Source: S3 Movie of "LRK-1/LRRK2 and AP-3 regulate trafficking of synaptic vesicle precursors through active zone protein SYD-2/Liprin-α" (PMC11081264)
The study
The authors film fluorescently tagged synaptic vesicle and lysosomal proteins in neurons of living C. elegans, and compare wild type with mutants to test which genes affect how these proteins are sorted and transported.

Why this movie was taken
It is one of a set filming the same marker pair in different genotypes. This one is an lrk-1(km17) mutant; lrk-1 is the worm orthologue of LRRK2. It shows the process of a PLM touch receptor neuron, with the cell body on the right; anterograde means away from the cell body, here leftward. Green is SNG-1::GFP (synaptogyrin, a synaptic vesicle membrane protein); red is CTNS-1::mCherry (a lysosomal cysteine transporter). Overlap of the two would look yellow. The colours were taken one after the other at 1.3 frames per second, so a fast particle may look slightly offset between colours. The methods describe L4 worms anaesthetised in tetramisole and movies of 3 min. One panel; the scale bar's length is not stated for this movie.

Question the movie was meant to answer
Where are the two markers along the process, do they move, in which direction, and do they travel together or separately?

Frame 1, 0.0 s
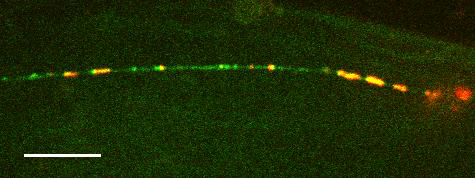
The PLM touch neuron is exporting membrane proteins from its cell body into a long, thin process whose microtubules, known from other work, point mostly plus-end outward. Kinesin-3 UNC-104/KIF1A normally carries synaptic vesicle precursors away from the soma, and dynein brings cargo back. Earlier work places LRK-1 at the Golgi, where it shapes what carriers contain through the AP-3 adaptor and limits their length through AP-1; in lrk-1 mutants long carriers are more frequent and depend only partly on UNC-104 (PMC5716593). With lrk-1 lost, the movie asks whether SNG-1 and CTNS-1 leave in the same carriers, and whether these move.

At this moment, many compartments in the process hold both proteins. Three bright, elongated ones lie in the proximal process, and further shared structures, some elongated and some compact, continue into the distal part, so CTNS-1 is not confined to the soma. The mixing is incomplete: weaker SNG-1 puncta and a faint SNG-1 trace along the shaft lack obvious CTNS-1, while the compartments at the cell body are dominated by CTNS-1, probably lysosomes. The long carriers could be single tubules or tightly clustered vesicles, which this resolution cannot separate. Shared position alone does not prove shared membrane; joint movement would be stronger evidence, and one frame cannot show motion or direction.

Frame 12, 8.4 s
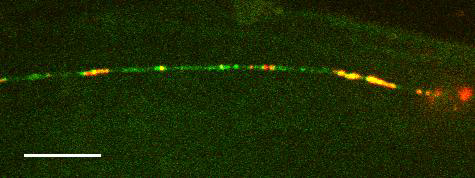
Motors are moving mixed-content carriers in both directions in this lrk-1 mutant neuron, with much pausing. Near the soma, the third long SNG-1/CTNS-1 carrier creeps anterograde, pauses, then meets the nearly stationary second one, so by 8.4 s they form one continuous structure. As it sets off it loses a piece the other way: a small CTNS-1-weighted tip draws out of its somaward end by 0.8 s, is free by 1.5 s with some SNG-1 aboard, runs retrograde and stalls beside the soma by about 5 s. Opposing kinesin and dynein pulls on one tubule would explain this, as would a docked vesicle leaving.

Farther out, another mixed carrier sits still until about 6 s, then moves retrograde and joins its neighbour. Both proteins shift together in these carriers, which supports shared or tethered membrane better than position alone did. Docking end to end and true fusion would look alike here.

In the mid-process, one compact compartment resolves into two adjacent puncta as one part edges anterograde, either through fission or because two vesicles drew apart. Several SNG-1-rich puncta barely move.

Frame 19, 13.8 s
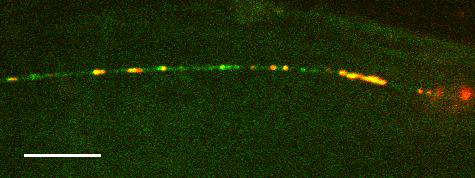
Mixed carriers keep moving both ways, and one distal contact now comes apart. The distal pair compacts by 9.2 s, stretches toward the soma by 10.7 s and has separated by 12.3 s. One part stays put while the other runs retrograde, then slows. The run is almost continuous with the arriving carrier's, which suggests passing, but the part that leaves carries about 1.6 times the SNG-1 of the carrier that arrived, and the part that stays has lost about a third. Simple passing is therefore not enough: SNG-1-bearing membrane probably changed hands, by fusion then fission or because a docked piece of the neighbour left too. Both parts keep both proteins, so the split is not clean sorting.

In the mid-process, the outer of two adjacent puncta turns back, overlaps its partner at 9.2 s and continues somaward, so it probably passed the partner after a switch from kinesin to dynein. The most distal carrier also moves retrograde, both markers together.

Near the soma, the third long carrier draws fully into the second by 11.5 s. The narrow gap between that merged carrier and the outer one then closes by 13.8 s. Several SNG-1-rich puncta remain nearly still.

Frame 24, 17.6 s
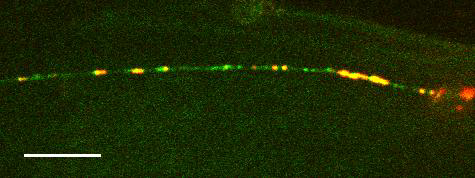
Transport is now mostly paused, with one clear exception: the most distal mixed carrier continues retrograde. It keeps a fairly steady pace until about 16 to 17 s, then stalls, having gone well beyond the slight somaward shift of the whole neuron. SNG-1 and CTNS-1 travel together, as expected for one shared carrier, and dynein is the likely motor.

Near the soma, the elongated cluster loosens. A narrow waist reappears by 15.3 s as its outer part edges anterograde while its inner end stays with the soma. Both parts keep both proteins. This favours reversible docking over completed fusion, although a tubule thinning under opposing motor pulls would look similar.

The stalled puncta beside the soma, including the one shed earlier, now show their SNG-1 more clearly. SNG-1 signal in the nearby shaft and a CTNS-1 spot in the soma become clearer around the same time, so a focus shift is likelier than new SNG-1 delivery.

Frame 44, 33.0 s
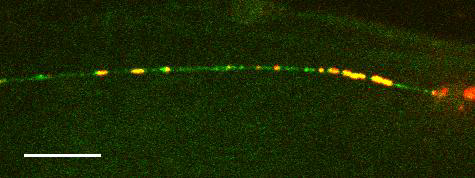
Mixed carriers are now moving both ways again. The most distal carrier reverses: after its earlier retrograde run it heads anterograde, mostly between 19.9 and 25.3 s, and stalls at the edge of the field. Reversals like this suggest that kinesin and dynein share one cargo.

The inner member of the mid-process pair runs retrograde, reaches a nearly still SNG-1-rich punctum, then passes it and stops just short of the proximal cluster. It looks nearly pure CTNS-1 at 27.6 s but shows both markers once stopped, so sequential imaging, not sorting, probably explains the brief mismatch. A mixed punctum beside the soma also steps back after 27.6 s and joins or overlaps its neighbour.

The proximal cluster comes apart as its outer tip stretches anterograde: the waist opens by 25.3 s, then a smaller, CTNS-1-weighted piece separates by 27.6 s. Opposing motor pulls could undock carriers or break a tubule. The waist opening again favours docking; the smaller piece could be true fission.

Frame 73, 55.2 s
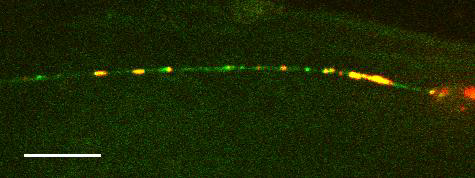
The proximal carriers regroup as CTNS-1-weighted membrane returns to the outer long one. At 40.7 s a mixed punctum lies just ahead of that carrier, whose own outer end forms a bead. Between 43.0 and 45.3 s a CTNS-1-weighted part leaves the punctum, runs retrograde and joins the carrier, making a brief thin chain. It leaves behind a punctum weighted to SNG-1, near where a weaker SNG-1 punctum lay before the cluster stretched out. Two docked vesicles may have parted, or one compartment divided its proteins; dynein probably pulled the part that moved.

By 47.6 s the gap to the inner carrier has closed. A narrow bridge then persists to 55.2 s while the inner carrier lengthens toward the soma. Renewed contact again fits reversible docking; the persistent bridge leaves fusion open. A small CTNS-1-weighted punctum lies just ahead of the outer carrier, and the two puncta farther out, one of them the SNG-1-weighted one, draw together by 55.2 s.

In the mid-process, a CTNS-1-weighted punctum steps retrograde by 40.7 s, then stalls. The carrier at the distal edge disappears by 36.8 s, probably leaving anterograde. The other large distal mixed carriers barely move.

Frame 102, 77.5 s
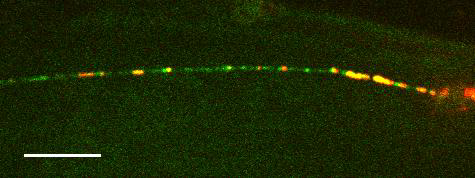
The long proximal carriers are now shedding smaller mixed pieces toward the soma. The inner carrier lengthens somaward by 62.9 s, and at 66.0 s a piece lies free beyond its end. This piece carries both proteins, moves retrograde and stalls short of the soma by 69.8 s; a second one extends from the same end at 77.5 s. Dynein pulling on a tubule until it breaks would fit, as would docked vesicles leaving one by one. The bridge noted earlier proves temporary: it parts from the outer carrier at 59.1 s, rejoins, stands alone at 69.8 s, then stays with the outer carrier as the inner gap opens.

SNG-1 can also travel alone. A small SNG-1 punctum without detectable CTNS-1 leaves a stationary SNG-1-rich punctum at 72.1 s and runs retrograde to the next mixed one by 73.7 s. It is present in successive frames, so the SNG-1-rich pool is not wholly anchored.

Distally, a stalled mixed carrier divides by 59.1 s. A CTNS-1-weighted part steps anterograde, leaving an SNG-1-weighted punctum. Both then stay nearly still, so sequential imaging cannot explain the difference; some separation of the proteins probably still occurs without LRK-1, unless two carriers simply undocked.

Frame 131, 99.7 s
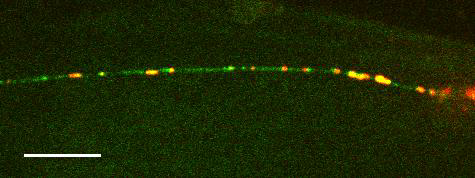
Motors are again moving carriers both ways, and one CTNS-1-weighted carrier now makes a sustained anterograde run. It protrudes from the outer proximal carrier at 81.3 s, passes a mixed punctum by 85.2 s, then slows and reaches an SNG-1-rich punctum by 99.7 s. Its CTNS-1 bias persists at slow speed, so sequential imaging is an unlikely cause. Kinesin probably drives it, whether it budded or merely undocked.

The latest piece extending from the inner carrier moves to the puncta beside the soma by 81.3 s, apparently returns by 85.2 s and rejoins the carrier by 89.0 s, which then compacts. Shedding is therefore reversible, more like docking or tethering than one-way fission.

Distally, a mixed carrier runs retrograde mainly between 85.2 and 89.0 s, both markers together, and stalls beside its neighbour. The separated CTNS-1-weighted carrier compacts and creeps anterograde, still containing SNG-1, so sorting there remains partial.

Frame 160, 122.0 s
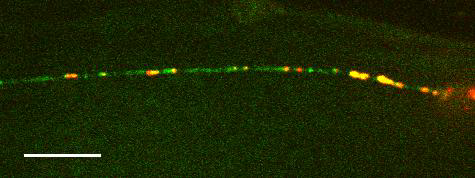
The motors on the CTNS-1-weighted runner change direction twice, and it crosses the same SNG-1-rich punctum each time without visibly mixing with it. The runner moves on from this punctum after 99.7 s, turns back at about 103.6 s just short of the next mixed punctum, and goes retrograde past the SNG-1-rich one by 107.4 s. After a pause it heads outward again, lingers on the SNG-1-rich punctum at about 115 to 119 s and is beyond it by 119.7 s. The punctum stays in place with its signals unchanged. Kinesin and dynein probably act on this one carrier in turn, and meeting alone does not mix the proteins.

In the mid-process, by contrast, a small CTNS-1-weighted punctum steps anterograde by 104.4 s onto a faint SNG-1 punctum, and the two signals then stay together, perhaps by docking.

Near the soma, the mixed punctum beyond the outer carrier comes apart. Its CTNS-1-weighted part runs retrograde into the outer carrier by 119.7 s, leaving an SNG-1-weighted punctum behind. The inner carrier extends a mixed bead somaward over the same few seconds; dynein pulling on a tubule or a docked vesicle would fit.

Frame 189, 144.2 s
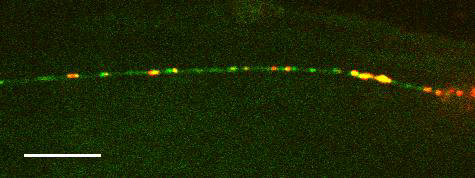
Dynein now probably drives a CTNS-1-weighted carrier from the inner proximal carrier all the way to the soma's edge. The mixed bead at the carrier's somaward end stands free at 129.7 s, then rejoins it. At 134.3 s a CTNS-1-weighted piece leaves the same end and runs retrograde at nearly constant speed. It reaches the puncta beside the soma at 136.6 s, brightens each in turn as it passes over them, and stops at the soma's edge by 139.6 s, where a new CTNS-1-weighted punctum remains. SNG-1 trails slightly behind during the run, as sequential imaging of a fast carrier would produce, and weak SNG-1 is present once it stops. The stalled puncta neither hold it nor move with it. A return to the soma would fit delivery to lysosomes, which is not shown.

The outer and inner carriers touch, part and approach again, as expected for reversible docking.

Farther out, the advancing CTNS-1-weighted punctum overlaps the mixed one by 125.8 s. Two separate again by 133.5 s, and the CTNS-1-weighted one now leads and creeps anterograde. It probably passed without completely mixing, though exchange during contact is possible. The large distal carriers stay stalled.

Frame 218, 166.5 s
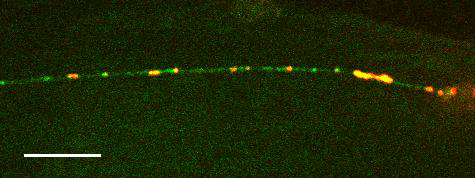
The anterograde runner keeps its distinct cargo as it meets two puncta in the mid-process. This CTNS-1-weighted carrier reaches the first at about 150 s, rests on it for some 7 s and has moved on by 158.8 s. That punctum is the mixed one formed when a CTNS-1-weighted punctum joined a faint SNG-1 punctum; it stays in place with both signals little changed, so passing is likelier than merger, although a swap of two similar vesicles would look the same. The runner then reaches the second, SNG-1-weighted punctum by 162.7 s and stops there. Kinesin probably powers the run; the pauses could reflect obstruction or brief tethering.

Distally, a small SNG-1-weighted carrier with at most faint CTNS-1 runs retrograde across the gap between two large carriers, ending at the more proximal one by about 150 s. It is dim but present in successive frames, so dynein probably also moves SNG-1 largely apart from CTNS-1. The large carriers themselves stay paused, with both proteins.

Near the soma, the outer and inner carriers close their gap by 158.8 s and remain in contact, another reversible approach or perhaps fusion this time. The carrier that had returned to the soma's edge shifts slightly outward by 162.7 s and joins or overlaps its neighbour, so it had not settled there.

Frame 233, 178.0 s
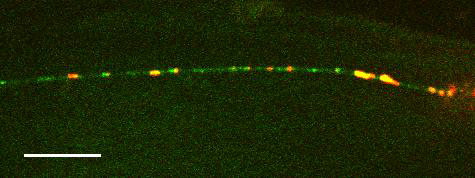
The mid-process runner reverses, and its overlap with the SNG-1-weighted second punctum proves temporary. This CTNS-1-weighted carrier, which had looked docked or fused, leaves retrograde by 168.8 s while the SNG-1 signal stays in place. It reaches the first, mixed punctum by 171.9 s, passes it by 174.2 s in its fastest step, then slows and stalls before the next mixed punctum nearer the soma. Dynein probably took over from kinesin on the same carrier. Both encounters ended without a complete merger, so brief docking or passing now fits better than full fusion, although small exchanges would be missed.

Near the soma, the outer and inner carriers part again by 170.3 s, so their contact was also reversible. The inner carrier briefly points a tip back across the gap, then by 174.2 s extends a CTNS-1-weighted tip somaward that persists. Dynein pulling on a tubule or a docked vesicle would fit; no piece has broken free. The large distal mixed carriers remain stalled.

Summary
The PLM neuron carries SNG-1 and CTNS-1 along its process, often in shared compartments. Motors shift these in short runs broken by long pauses. Kinesin probably drives the outward runs and dynein the returns. At 0 s, long mixed carriers occupy the proximal process and others lie distally, while CTNS-1 dominates the soma. By 13.8 s mixed carriers move both ways, and a distal carrier has met a neighbour and moved on with more SNG-1 than the carrier that arrived. The most distal carrier runs retrograde from about 8 to 17 s, then reverses anterograde between 19.9 and 25.3 s.

The proximal carriers repeatedly touch, stretch and part, and release smaller pieces toward the soma (1.5, 66.0 and 134.3 s); the last runs to the soma's edge by 139.6 s. At 59.1 s a distal carrier divides into a CTNS-1-weighted and an SNG-1-weighted part, which remain distinct to the end. A CTNS-1-weighted carrier advances through the mid-process from 81.3 s, turns back at 103.6 s, advances again to 162.7 s, then returns by 174.2 s. Most large carriers are paused at 178.0 s, with both proteins.

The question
The movie answers the question for this mutant, but only partly. Both markers extend along the process in many shared compartments (0, 17.6, 77.5, 122.0 and 178.0 s). Both move in both directions, with frequent pauses. They often travel together: the most distal carrier holds both during its retrograde run and its anterograde return. They can also travel largely apart: an SNG-1 punctum without detectable CTNS-1 runs retrograde at 72.1 to 73.7 s, a dim SNG-1-weighted one does so by about 150 s, and a CTNS-1-weighted carrier goes both ways (81.3 to 174.2 s). Joint motion supports shared or tethered membrane but does not prove one compartment. The wild-type movie of the same pair also shows moving carriers with both markers and a bright mixed stretch, so shared carriers alone are not specific to this mutant. One neuron of each cannot show which features result from losing LRK-1; earlier work did find long carriers more often in lrk-1 mutants (PMC5716593).

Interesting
1. The long proximal carriers touch and part repeatedly (13.8 to 178.0 s). Reversible docking or tethering seems likely, and full fusion less so; I am moderately confident. A distal encounter (8.4 to 12.3 s) ended with SNG-1 redistributed, so some contacts may exchange membrane. Photoconverting one carrier and checking whether label enters its neighbour would test exchange, and correlative electron microscopy would distinguish tubules from clusters.

2. The carrier that splits by 59.1 s leaves two parts with different protein bias, lasting to 178.0 s, and mixed puncta near the outer proximal carrier twice release a CTNS-1-weighted part while an SNG-1-weighted one stays (43.0 to 45.3 s and by 119.7 s). Some sorting may occur within the axon without LRK-1, or carriers may have undocked. The differences are fairly certain, the mechanism is not. Faster simultaneous two-colour imaging, with and without AP-3, would test this.

3. A CTNS-1-weighted carrier crosses one SNG-1-rich punctum three times (99.7 to 119.7 s), and the punctum stays in place unchanged. It may be anchored or lack active motors, and may not readily fuse with passing carriers; yet SNG-1 can leave such a punctum (72.1 s). The passing is fairly certain, the cause a guess. Imaging an active-zone marker, tagged UNC-104 and tagged dynein would test it.

